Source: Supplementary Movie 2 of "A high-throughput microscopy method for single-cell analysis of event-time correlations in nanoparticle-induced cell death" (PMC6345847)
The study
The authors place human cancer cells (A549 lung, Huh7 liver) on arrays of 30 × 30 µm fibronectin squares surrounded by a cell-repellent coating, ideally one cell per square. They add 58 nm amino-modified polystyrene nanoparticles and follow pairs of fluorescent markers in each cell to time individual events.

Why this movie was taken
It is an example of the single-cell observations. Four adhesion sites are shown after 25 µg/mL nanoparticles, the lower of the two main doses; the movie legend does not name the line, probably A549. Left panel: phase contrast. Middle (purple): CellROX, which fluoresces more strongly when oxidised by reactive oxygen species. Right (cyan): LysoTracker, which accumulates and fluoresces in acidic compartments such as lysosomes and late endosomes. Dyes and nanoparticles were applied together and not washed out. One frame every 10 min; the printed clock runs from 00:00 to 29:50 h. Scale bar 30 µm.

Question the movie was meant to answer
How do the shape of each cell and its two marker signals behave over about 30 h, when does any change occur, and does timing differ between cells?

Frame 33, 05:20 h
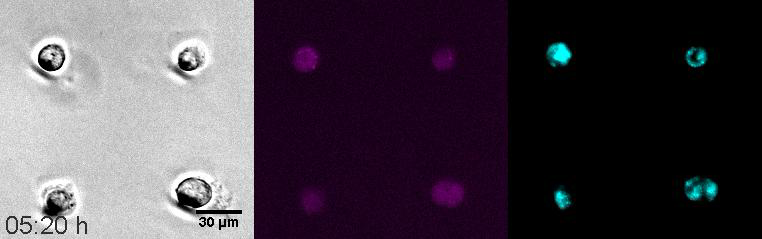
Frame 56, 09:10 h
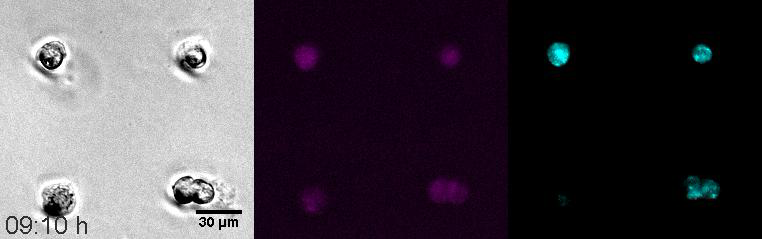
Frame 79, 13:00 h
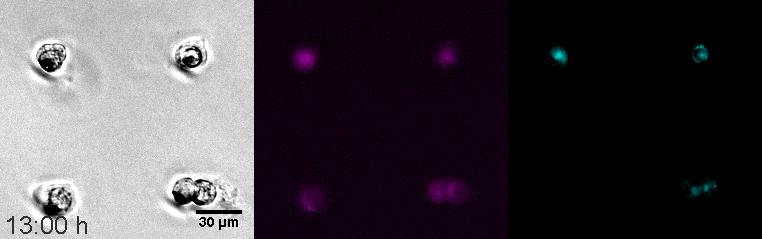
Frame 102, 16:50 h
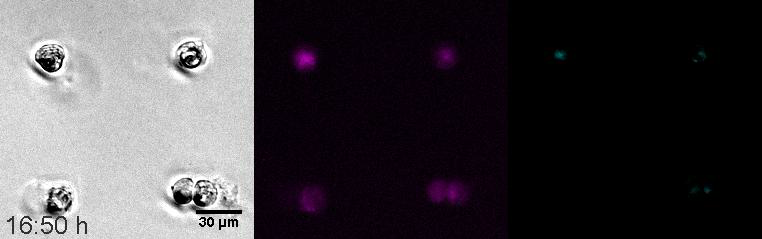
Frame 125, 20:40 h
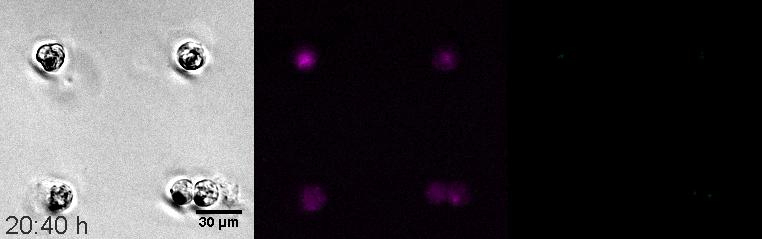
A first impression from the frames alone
A dense body of about 2 µm stays at one point on the cell edge for about 23 h, then appears to relocate across the lobe in the last hour. The close-ups show a small dark knob at the same edge position from about 05:00 h to 28:20 h. It looks darker and better separated from about 23:00 h. At 28:50 h it sits further out, and by 29:50 h a similar body lies near the cleft, roughly 15 µm away by eye. No note mentions it. Long anchoring followed by sudden movement suggests that a tether (cortex, membrane neck or extracellular attachment) finally failed. That would be a late mechanical event in a cell described as almost static. The body could be a nanoparticle agglomerate, a pinched bleb, an apoptotic-like body or an organelle freed inside a fluid-filled membrane cap. Its contents and its side of the membrane are unknown.

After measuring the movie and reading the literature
A clinging speck loosens and shifts late
On one dying, nanoparticle-treated cell, a dark speck about 2 µm wide clung to the edge for about a day, loosened over roughly 90 minutes, then shifted about 11 µm between two frames and came to rest by the groove between the cell's two lobes.

This is one event: 1 of 4 sites in Movie 2, and none of 17 distinct cells in Movie 3 sampled for it. What the body is made of, which side of the membrane it lies on, and what held it could not be tested.

At the lower-right site, a cell given amino-modified polystyrene nanoparticles rounds and becomes two touching lobes. A dark spot about 2 µm across appears on the left rim at 03:40 h; the spot score there jumps from 13 to 47 between consecutive frames. It remains on that side for about 25 h, usually moving 0.3-0.5 µm per 10 min after drift correction. It was not pinned exactly, since it crept 4.6 µm around 22-25 h and made occasional steps of about 2 µm earlier.

From 27:30 h its steps grow to a median of 1.75 µm, while a control spot in nearby debris stays at 0.16 µm (window chosen after looking). Between 29:00 and 29:10 h it shifts 10.8 µm, then settles by the cleft. So loosening was gradual before the shift. The left position empties in the same frame in which the upper one fills, and no other candidate spot was detected. One object is the likeliest reading, although the path was not filmed and an exchange of particles keeps about 8%.

Before the release its centre lay at or just inside the rim; from frame 173 it lay 1.0-1.7 µm outside. The later position favours a particle on the outer surface; the earlier one leaves room for a body beneath the membrane. It has no LysoTracker signal and is not bright in CellROX. Debris drifts through this field, and one Movie 3 cell carries a wagging, partly stalked body. That body stayed on even when its cell collapsed, which speaks against release being a regular consequence of cell death.

The reader's failed tether is therefore an inference. No tether was seen, and a free particle this size could diffuse the distance within one frame interval, so stored tension is not needed.

All six source figures and the supplement text were checked; none shows this body. The nearest opened paper, PMC4490561, describes small beads shearing from strings on dying monocytes. What remains new is a single long dwell with gradual loosening. The observation is real, but minor and probably ordinary.

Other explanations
Shares sum to 100%.
1) Debris or nanoparticle agglomerate from the medium, 43%. For: abrupt appearance, drifting debris, particle-filled background in Movie 3. Against: capture not seen, particles unlabelled, source calls the particles well dispersed.
2) Cell-derived fragment or pinched bleb on the surface, 35%. For: appears as the cell rounds; stalked example in Movie 3. Against: no neck or growing parent bleb seen.
3) Body under the outer membrane in a fluid-filled cap, 12%. For: rim-following path, centre inside the rim before frame 172. Against: centre beyond the rim after frame 173, small steps after the shift (median 1.0 µm).
4) One particle left and another arrived within the same 10 min, 8%. Against: exact exchange, similar size, no other spot in the searched background.
5) Drift, focus or repeated frames, 2%. Against: control moved 0.12 µm during the shift, no duplicate frames.

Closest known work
Nearest, opened in passages: PMC4490561. Apoptotic monocytes form beads of 1-4 µm on membrane strings that shear off as apoptotic bodies. Same: size, loss of attachment to a dying cell. Differs: many beads on long strings, imaging over about 4 h, not found in the neuronal and epithelial lines tested. Left as new: only one roughly 25 h dwell with graded loosening and a shift along the rim.
PMC12528690, opened in passages: dying cells, A549 included, leave vesicles anchored to the substrate. Differs: not on the cell edge, not relocating.
PMC5700114, opened in passages: PS-NH2 kill Huh7; protein-coated particles tend slightly to aggregate. No edge-bound body in those passages.
PMC6345847, source, opened: not reported.
PMC5491521, search summary only: tethered bacteria fluctuate and detach; physical analogue only.

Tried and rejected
First tracker jumped to dark cortex, discarded; rim-restricted tracker checked by overlay. Phase-correlation drift disagreed between patches, replaced by NCC. Late circle fit failed (R 15.7 µm), replaced by a ray-based rim test. Size before about frame 172 is inflated by contact with the lobe (2.9-4.4 µm). Two edge-bearing cells in Movie 3 proved to be one cell shown twice. A first check of the other sites was mis-cropped and redone: no comparable lasting rim body at the other three. Replacement by another particle judged unlikely. Searches on beads and blebbing membranes gave no direct match.

